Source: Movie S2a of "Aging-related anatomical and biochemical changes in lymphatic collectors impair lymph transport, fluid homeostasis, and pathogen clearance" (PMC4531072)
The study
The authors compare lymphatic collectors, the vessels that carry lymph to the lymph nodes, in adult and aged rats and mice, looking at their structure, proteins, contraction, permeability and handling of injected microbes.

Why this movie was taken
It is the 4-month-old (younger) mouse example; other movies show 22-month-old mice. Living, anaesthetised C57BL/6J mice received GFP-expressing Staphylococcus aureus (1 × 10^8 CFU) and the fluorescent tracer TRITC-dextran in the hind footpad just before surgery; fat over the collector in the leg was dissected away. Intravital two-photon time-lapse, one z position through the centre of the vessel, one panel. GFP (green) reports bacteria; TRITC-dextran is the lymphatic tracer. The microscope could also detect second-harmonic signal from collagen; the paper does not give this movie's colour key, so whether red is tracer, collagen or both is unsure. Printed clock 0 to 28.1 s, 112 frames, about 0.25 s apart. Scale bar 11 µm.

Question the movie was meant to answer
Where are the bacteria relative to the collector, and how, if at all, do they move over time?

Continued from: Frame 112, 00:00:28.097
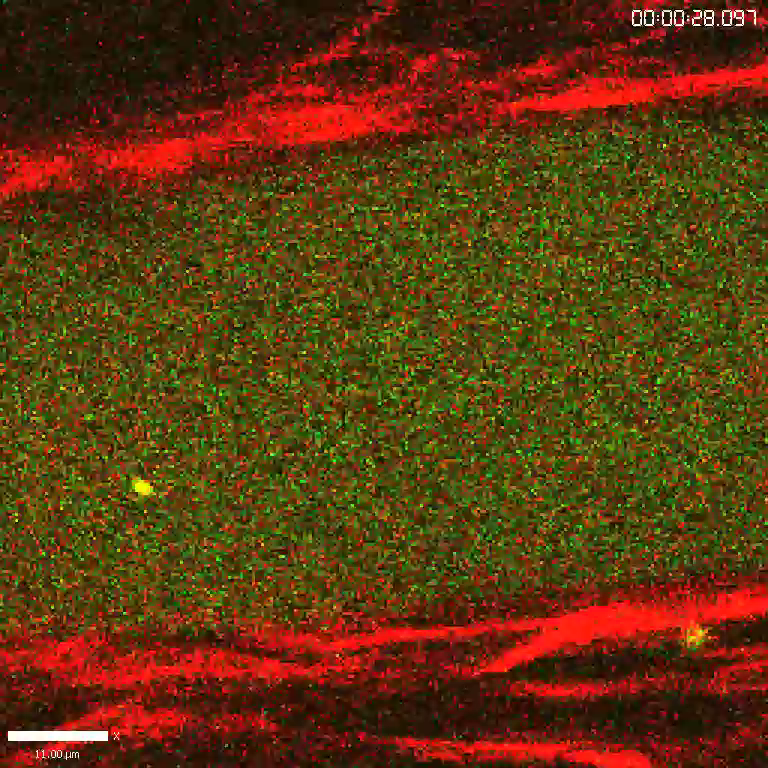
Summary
A lymphatic collector carries bacteria as passive cargo: lymph moves them along the lumen while endothelium and the outer coat enclose the stream. From 0 to 0.5 s, one GFP-positive body 10 µm inside the wall travelled near 70 µm/s. By 1.8 s, others went near 115-120 µm/s in mid-lumen and 35 µm/s at 6 µm from the wall, the graded speeds of laminar flow. At 16.7-17.5 s a body at the first one's depth still moved at 69 µm/s, so flow was steady on this scale. Flow kept one direction wherever tracks were secure. Bodies came sporadically, with larger ones at 2.0-2.5, 15.7-16.2 and 18.7-20.0 s, an empty spell from 20.3 to 24.6 s and a burst at 24.8-26.1 s.

The collector stayed about 55 µm wide, without sustained contraction. Every 1.9 s the tissue jumped as a block, more than 10 µm along the vessel and up to about 5 µm across, and recovered within a few tenths of a second. One wall or the other seemed to move because the scan caught them at different moments. Breathing is the likely cause. The rhythm alone would not prove it, since lymphatic contractions 1-2 s apart have been reported in young animals [PMC4932526], but block movement along the vessel argues against pumping. Pumping elsewhere or a pressure difference probably drove the flow.

The body outside the wall ended about 9-10 µm from its start, although nearby fibres moved only about 0-1.5 µm net. It is loosely lodged rather than anchored.

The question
Partly answered. Most GFP-positive bodies lie inside the collector and move along it with lymph; 0-1.0, 1.3-2.5, 6.1-6.3, 16.7-19.5 and 25-26 s show this best. One body stays outside the wall from 0 to 28.1 s, vanishing briefly during some tissue jolts, and moves far more slowly than those in the lumen. No body is seen crossing the wall. The outer body could have leaked earlier or arrived by another route. A single plane, 28 s and one young animal cannot exclude leakage elsewhere or show an age difference. Signal in both channels also leaves open whether each body is free bacteria, a clump or a host cell.

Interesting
1. Lymph flows without visible local pumping. A parabolic profile peaking near 115-130 µm/s fits most speeds. Its mean, about 60 µm/s, is close to the 53 ± 16 µm/s measured without label in the mouse popliteal afferent vessel [PMC4932526]. It implies wall shear of roughly 0.1 dyn/cm², assuming water-like viscosity; low shear could weaken flow-dependent nitric oxide signalling. Moderate confidence in the profile, low in the shear value. Test: faster line scans of tracer beads through a whole pumping cycle.

2. Breathing may modulate lymph flow. Four bodies followed across a jolt, near 0.8, 17.9, 19.8 and 25.8 s, covered only 60-80% of the distance expected from their other steps. Changed depth could also explain this. Low to moderate confidence. Test: line scans synchronised with recorded breathing.

3. Bodies vary from 2 to 6 µm and sometimes arrive in bursts. Cocci may travel as clumps or inside phagocytes, which could change how the node receives them. Low to moderate confidence. Test: label neutrophils, macrophages and dendritic cells, then image collected lymph.

4. The outer body creeps along the vessel, mostly before about 7 s, and dims. It gains ground across the jolts and, unlike the fibres, does not slide back between them, so tissue motion may ratchet it forward. A fast-crawling leukocyte, or slow focus drift through an oblique object, remains possible. Low to moderate confidence. Test: longer z-stacks with leukocyte and endothelial labels, registered to collagen.

